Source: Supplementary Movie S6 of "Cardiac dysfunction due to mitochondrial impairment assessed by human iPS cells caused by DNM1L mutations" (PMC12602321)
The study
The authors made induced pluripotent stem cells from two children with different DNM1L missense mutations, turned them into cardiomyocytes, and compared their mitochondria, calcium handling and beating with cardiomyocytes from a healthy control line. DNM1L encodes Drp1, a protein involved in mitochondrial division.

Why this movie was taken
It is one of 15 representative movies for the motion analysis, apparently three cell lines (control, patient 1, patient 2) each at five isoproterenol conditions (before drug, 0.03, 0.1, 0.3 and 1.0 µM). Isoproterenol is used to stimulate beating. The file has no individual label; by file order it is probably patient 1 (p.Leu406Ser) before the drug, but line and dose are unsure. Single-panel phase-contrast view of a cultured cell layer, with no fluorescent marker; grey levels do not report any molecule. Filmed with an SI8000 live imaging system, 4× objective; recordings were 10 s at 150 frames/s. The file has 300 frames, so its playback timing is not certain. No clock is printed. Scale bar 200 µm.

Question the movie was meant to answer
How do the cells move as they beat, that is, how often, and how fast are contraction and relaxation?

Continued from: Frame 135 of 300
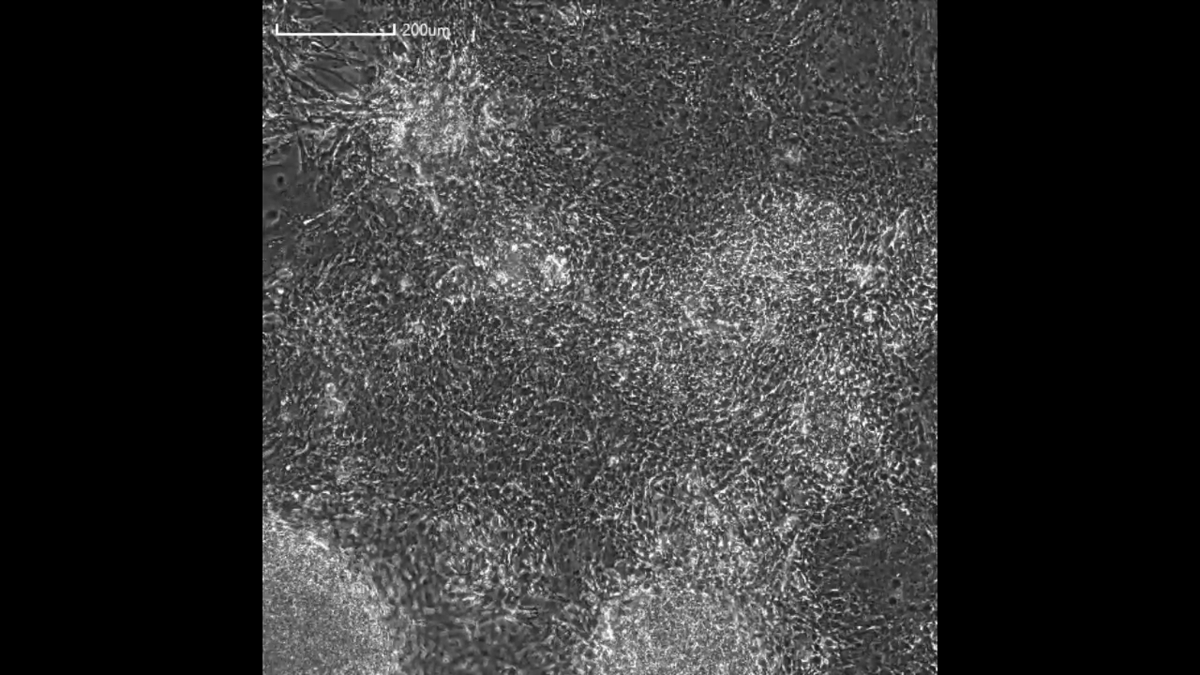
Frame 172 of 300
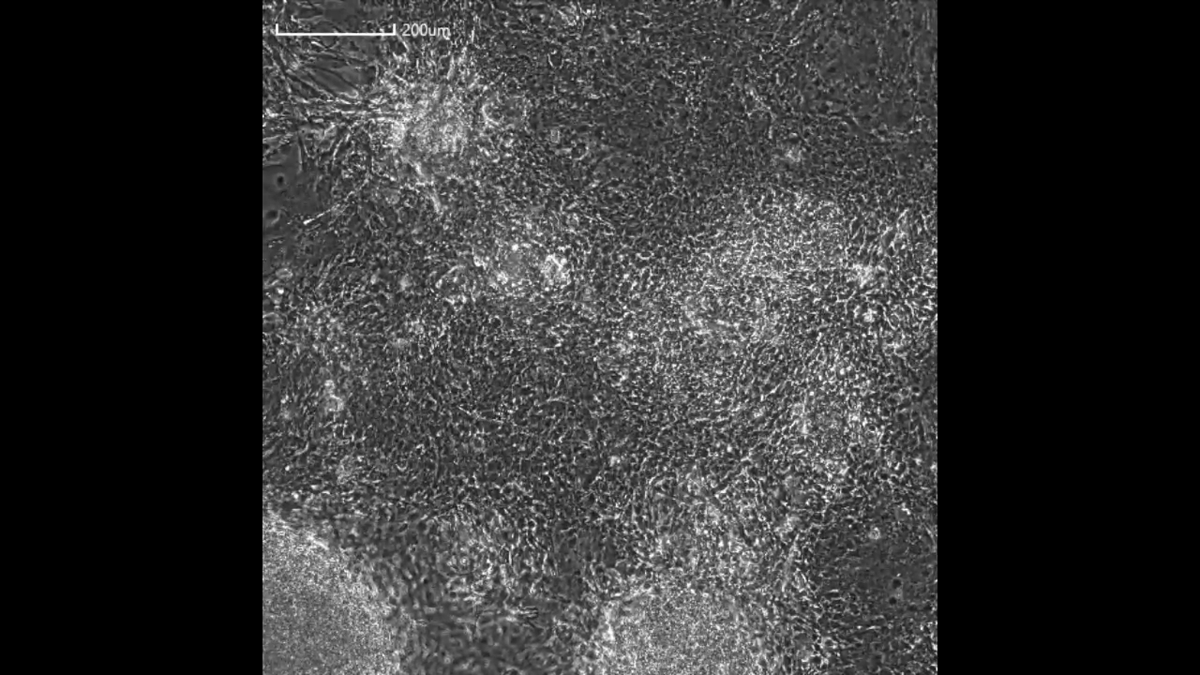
The sheet completes its relaxation and returns to rest. The rounded pair moves the last 5 µm away from the dense aggregate, most of it by frame 140, while the fan mound, curved border and cells between the mounds recover their final 2 µm or so. After about frame 141 the cells hold their places to frame 172. Each returns close to where it began, so the beat leaves no visible slack or lasting stretch.

That reversibility is what cross-bridge release and elastic recoil would produce. The whole beat, from onset at frame 122, lasted about 20 frames: 0.65 s if the file spans 10 s, with about 0.2 s of shortening, a short plateau and over 0.3 s of relaxation. The slow return would fit modest SERCA activity, which is common in immature iPSC-derived cardiomyocytes, but mitochondrial energy supply or passive stiffness could also affect it, and the movement does not tell them apart.

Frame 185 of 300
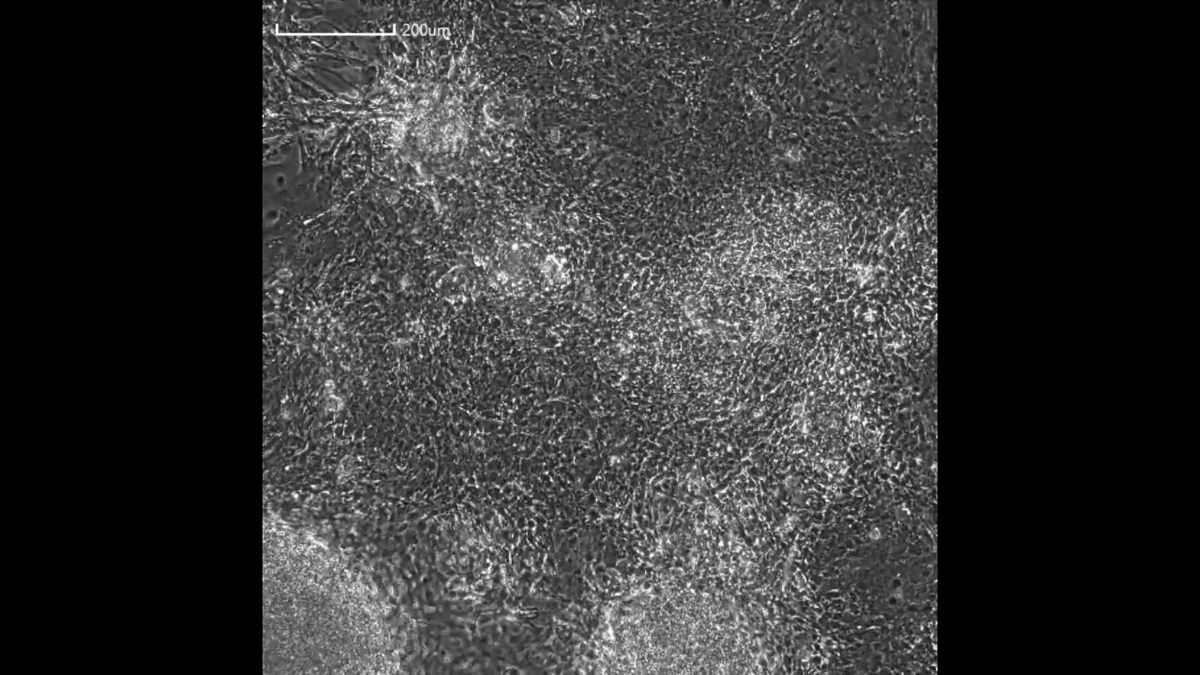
The sheet stays at rest until frame 184, and another contraction begins at frame 185. The fan mound and curved border move about 1.3–1.5 µm away from the fan, and cells between the dense aggregate and the second large mound move 0.6–1.3 µm toward the aggregate. The rounded pair is still at rest, as it was at the start of the previous beat.

This onset follows the last by 63 frames, and that one followed its predecessor by 62, so the rhythm is steady at about 29 beats per minute if the file spans 10 s. Such regularity points to one dominant pacemaker source driving the coupled sheet. The repeated order of movement points to a stable arrangement of active and passive tissue. Diastole, about 1.4 s between the end of one twitch and the next onset, takes up most of each cycle.

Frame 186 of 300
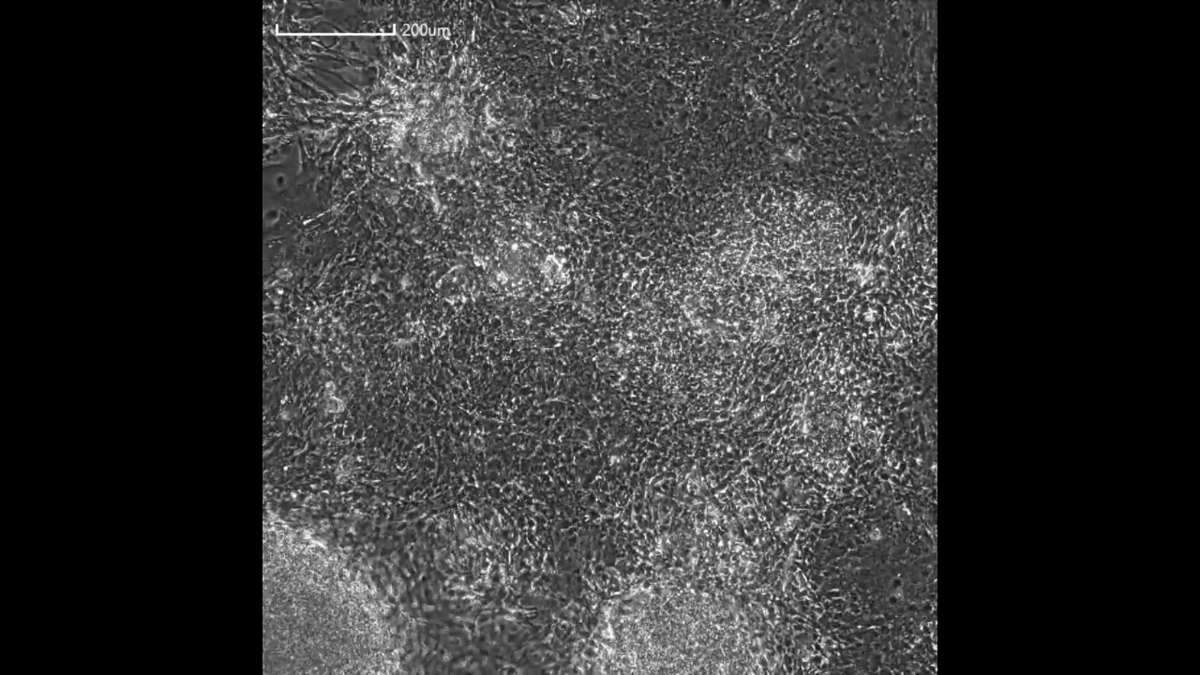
The cells contract rapidly in this step, again in the steep early part of the beat. The rounded pair starts to move and covers about 2.5 µm toward the dense aggregate. Cells along the aggregate's rim slide almost 3 µm, and the curved border by the fan mound reaches 3.5 µm from rest. The bright cluster stays where it is, and the streak-like cells have moved only about 1 µm.

The pair trails the fan mound by about one frame, 33 ms if the file spans 10 s, as in both previous beats. In other iPSC-derived cardiomyocyte sheets, excitation travels at about 0.2 m/s [PMC7511828], which would cross this whole field in about 6 ms. If conduction is similar here, the delay is probably mechanical, for instance stretching of compliant tissue, although locally poor coupling could also slow activation.

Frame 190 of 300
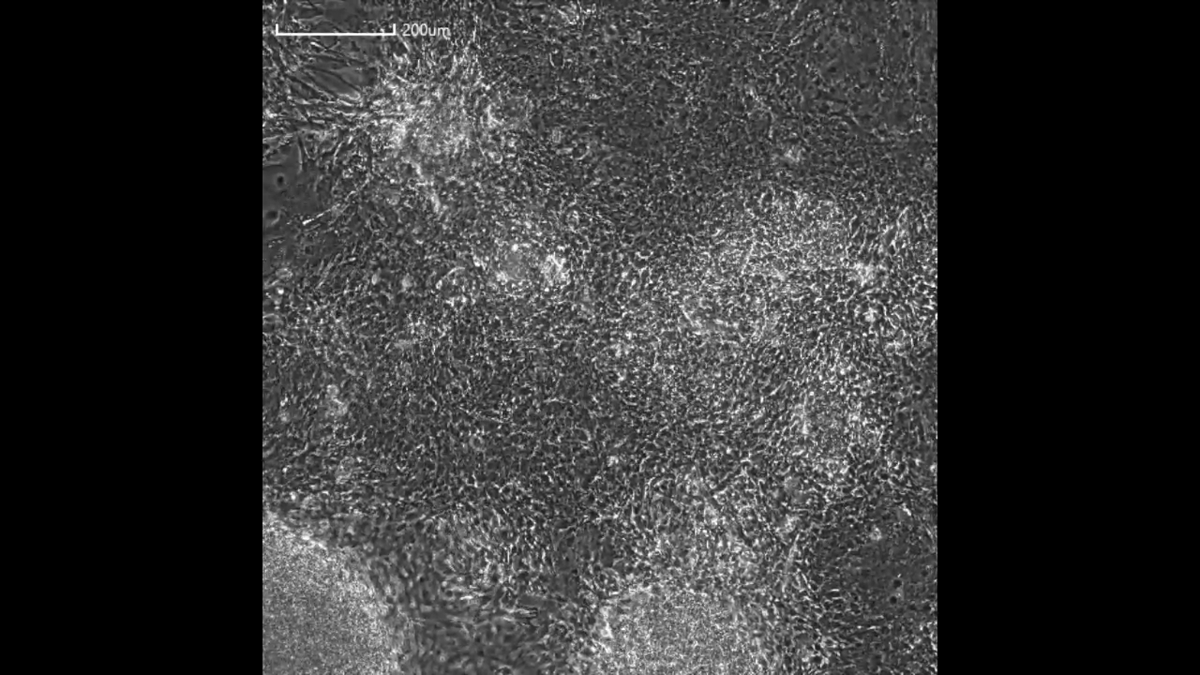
The sheet reaches the peak of this contraction. The rounded pair is carried another 5–6 µm, to about 8 µm from rest, toward the dense aggregate. The fan mound and curved border reach about 5 µm, and cells between the aggregate and the second large mound reach about 5–6 µm, with some in the gap moving farther. Average displacement levels off at about 2.4–2.5 µm, the same as in the two earlier beats.

Nearly equal amplitude from beat to beat suggests that each action potential releases a similar amount of calcium and recruits a similar number of cross-bridges. There is no sign of alternating strong and weak beats, which can appear when calcium reuptake fails to keep up. At this slow rate, long diastole gives the sarcoplasmic reticulum ample time to refill, so the test of reserve is mild. The four steps last 0.13 s if the file spans 10 s.

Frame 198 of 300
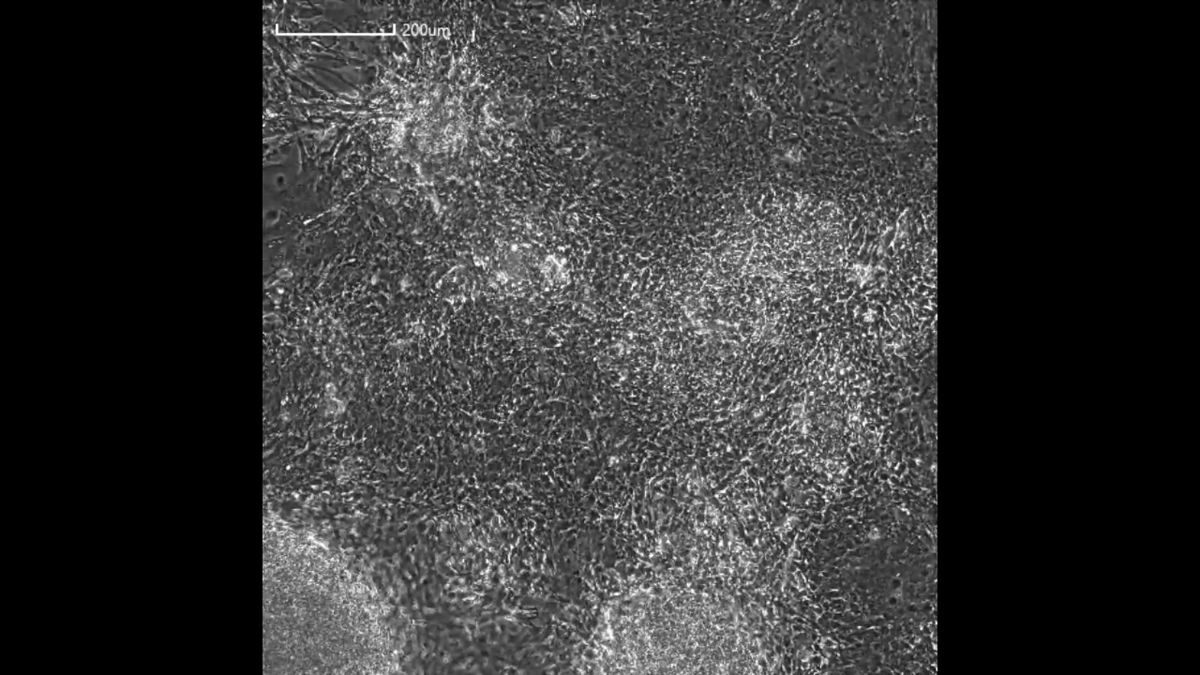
The cells hold their contraction briefly and then relax. Up to about frame 192 they stay near peak; by frame 198 the average displacement has fallen to a little over a third. The cells along the dense aggregate's rim are almost back to rest, the fan mound and curved border have recovered 3 µm or more, and the rounded pair is still nearly 5 µm from its resting place. The streak-like cells are, if anything, at their greatest shift, about 1.4 µm, while their neighbours recoil.

This mixture of early and late release repeats the previous beat, so it is probably set by local differences in active force and stiffness. Average relaxation peaks at about 11 µm/s if the file spans 10 s, against about 30 µm/s in contraction. Calcium uptake, cross-bridge detachment and elastic recoil all contribute to that speed and cannot be separated from movement alone.

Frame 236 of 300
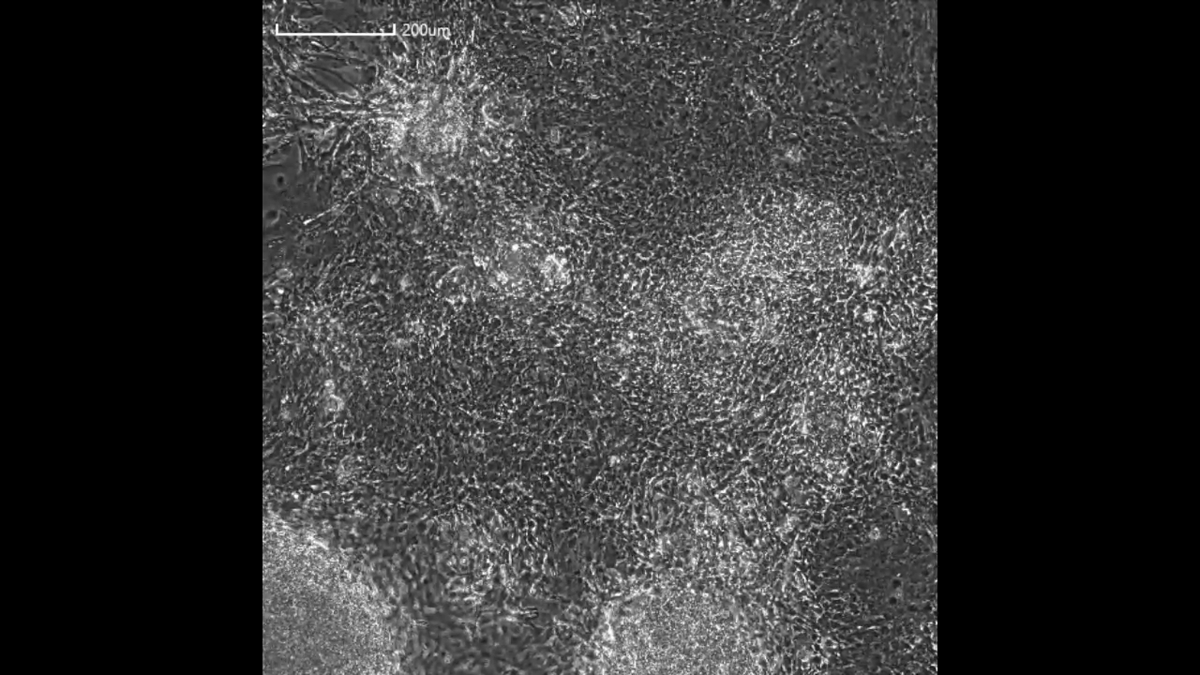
The sheet finishes relaxing and rests. The rounded pair returns its last 4–5 µm, most of it by about frame 202, as the fan mound, curved border and cells between the mounds complete their recoil. From about frame 204 to frame 236 the cells keep their positions, including the bright cluster, the streak-like cells and the isolated cell's tip. Cytosolic calcium is therefore probably low again, with few cross-bridges pulling.

This quiet period lasts about 1.1 s so far if the file spans 10 s, like the same part of the earlier cycles. No small extra twitch or delayed aftercontraction appears in it, so the frames give no sign of the spontaneous calcium release that can follow overload of the sarcoplasmic reticulum. Such a release need not move the cells enough to be seen. A quiet diastole neither supports nor excludes a Drp1 effect.

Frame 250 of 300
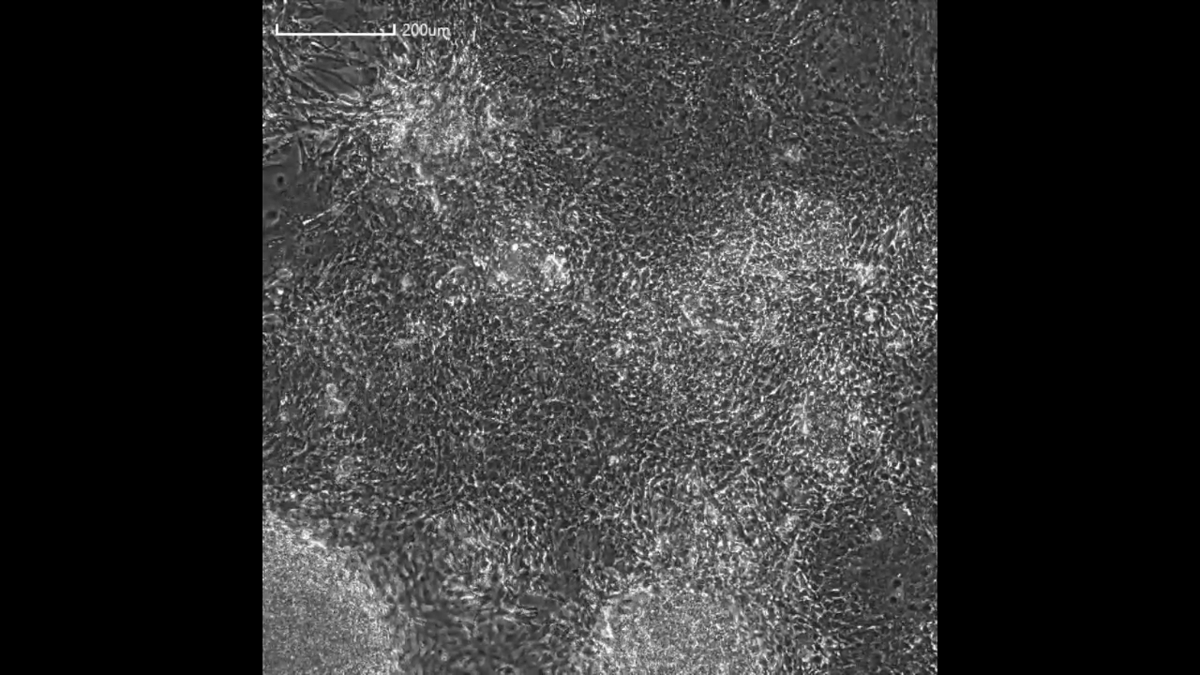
The sheet rests to frame 247 and then begins its next contraction. By frame 250 the cells are about 90% of the way to peak. The fan mound and curved border have moved 4–5 µm away from the fan, cells between the dense aggregate and the second large mound about 5 µm toward the aggregate, and the rounded pair 5–6 µm in the same general sense. The bright cluster has moved 0.3 µm and the isolated cell's tip under 1 µm.

The onset at frame 248 comes 63 frames after the last, so the rhythm holds at about 29 beats per minute if the file spans 10 s. Shortening is as quick as before, three-quarters complete within two frame steps. The fan mound again leads the rounded pair, so the pattern in which tissue is recruited and stretched has stayed the same through successive beats.

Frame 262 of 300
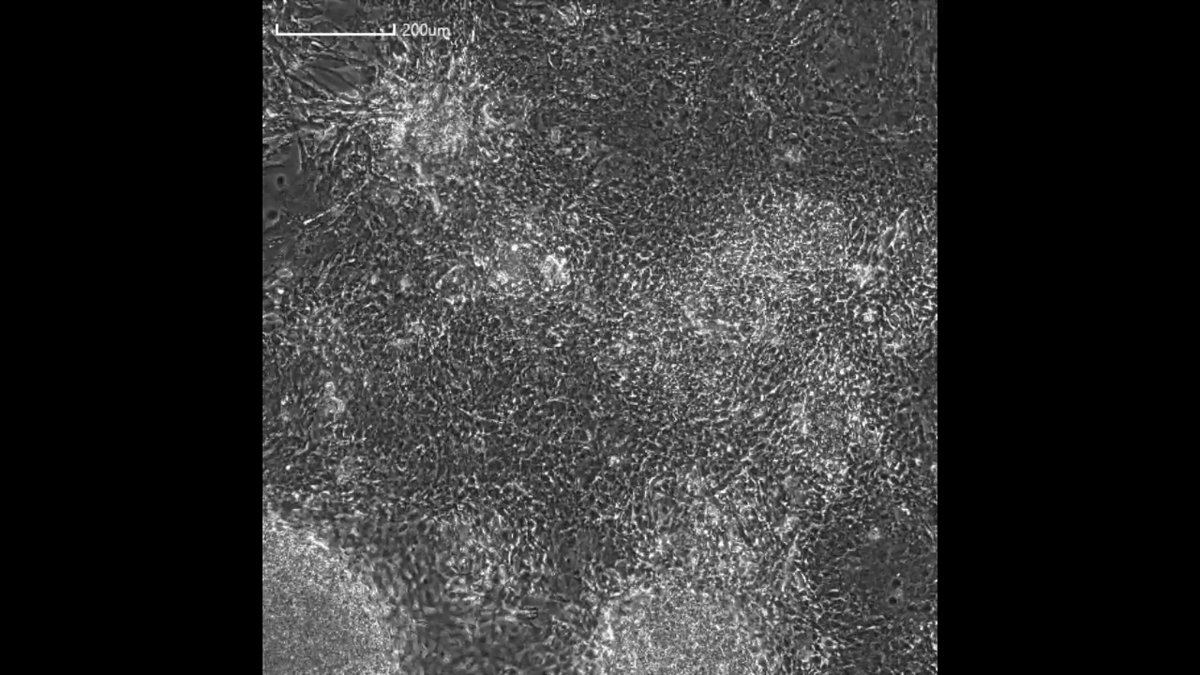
The cells reach peak contraction and then relax. The rounded pair peaks at almost 9 µm toward the dense aggregate near frame 255, when the fan mound and curved border are about 5 µm from rest. From about frame 256 the sheet lets go, and by frame 262 about a quarter of the average displacement remains. The aggregate's rim is back in place, the curved border is within 1.5 µm of rest, and the pair, last as before, still has about 3 µm to go.

Falling calcium and cross-bridge release probably start the recoil, while stretched cells around the shortened patches help pull them back. A video refresh at frame 251 sharpens every outline at once, even in still tissue, but the movement continues smoothly on both sides of it, so it is not the beat. These 12 steps last 0.4 s if the file spans 10 s.

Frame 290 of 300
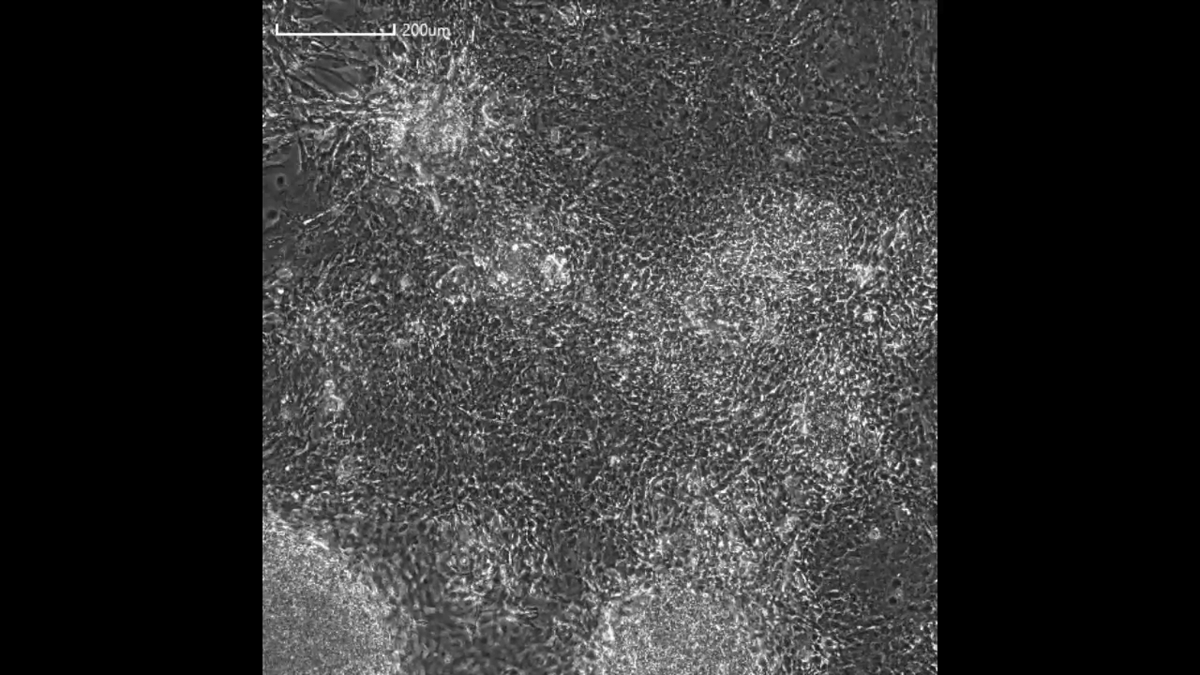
The sheet completes its relaxation and rests to frame 290. The rounded pair moves its last 3 µm away from the dense aggregate, mostly by about frame 267, and the fan mound, curved border and cells between the mounds recover their remaining 1–1.5 µm. For the next 20 frames or more the cells keep their places, with calcium probably low and few cross-bridges pulling. Every tracked patch ends within about 0.2 µm of its earlier resting position.

So exact a return after repeated beats shows that the tissue deforms elastically and stays attached, with no slow creep or detachment. The movie now covers about 9.7 s if the file spans 10 s, with four beat onsets seen at frames 60, 122, 185 and 248. The next would be due only after the end of the file. The rate and the phases of movement can be read; a Drp1 effect needs comparison with control cells.

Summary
In iPSC-derived cardiomyocytes, spreading depolarisation admits calcium, myosin shortens the sarcomeres, and calcium removal lets the cells relax. Mitochondrial ATP supports both phases. Here the sheet beats regularly. The movie opens during a contraction that relaxes by about frame 18, then shows four complete beats starting at frames 60, 122, 185 and 248. In each, cells between the dense aggregate and the second large mound are pulled up to about 12 µm toward the aggregate, a rounded pair moves almost 9 µm in the same general sense, and the fan mound slides about 5 µm away from its fan. The cells hold briefly, recoil and rest. Average displacement peaks at about 2.5 µm every time, with no strong–weak alternation. The bright cluster, the isolated cell's tip and the aggregate's core move 1 µm or less, which rules out drift of the dish. The only full compression refresh, at frame 251, is separate from the beat.

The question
Beats come every 62–63 frames. If the file spans the full 10 s, that is 2.1 s, or about 29 per minute. Shortening then takes about 0.2 s, the plateau about 0.15 s and relaxation a little over 0.3 s, followed by about 1.4 s of rest. Average speed peaks near 30 µm/s in contraction, a lower limit at this sampling, and 11 µm/s in relaxation. The camera rate would mean about 143 beats per minute here, and roughly 400 in companion movies S8 and S10 of the same field, so it is unlikely. In that field the interval falls from 63 frames to 51 (S7) and then about 22 (S8), and the time from onset to half relaxation falls from 13 frames to about 10 (S8, S10). Isoproterenol also speeds relaxation in other such sheets [PMC7511828], so this movie is probably the pre-drug one. The first file of the set, probably the control line, beats every 37 frames or so and relaxes about three times as fast. That agrees with the authors' statement of weaker contraction and relaxation in patient cells, but one field each, at different rates, cannot assign the cause to Drp1.

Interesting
First, the rounded pair starts about one frame (33 ms) after the fan mound and relaxes later than the aggregate's rim in every beat. Excitation would probably cross the field in about 6 ms, so a mechanical delay is my guess, with moderate confidence. Voltage or calcium mapping at full frame rate would separate it from poor coupling.

Second, movement is patchy: fast patches lie beside the nearly still cluster and aggregate core. The pattern is clear and repeats; whether the still areas are non-muscle cells, stiff tissue or balanced pulls is not. Troponin T and vimentin staining with traction force measurement would tell.

Third, the fan is stretched in each beat: its mound end moves about 5 µm away while its outer ends move less than 2 µm, a lengthening of about 2–3%. The fan cells therefore seem to be pulled more than they pull, as fibroblasts or weakly contracting muscle might be. Cell-type staining and laser cutting of the fan would test this.

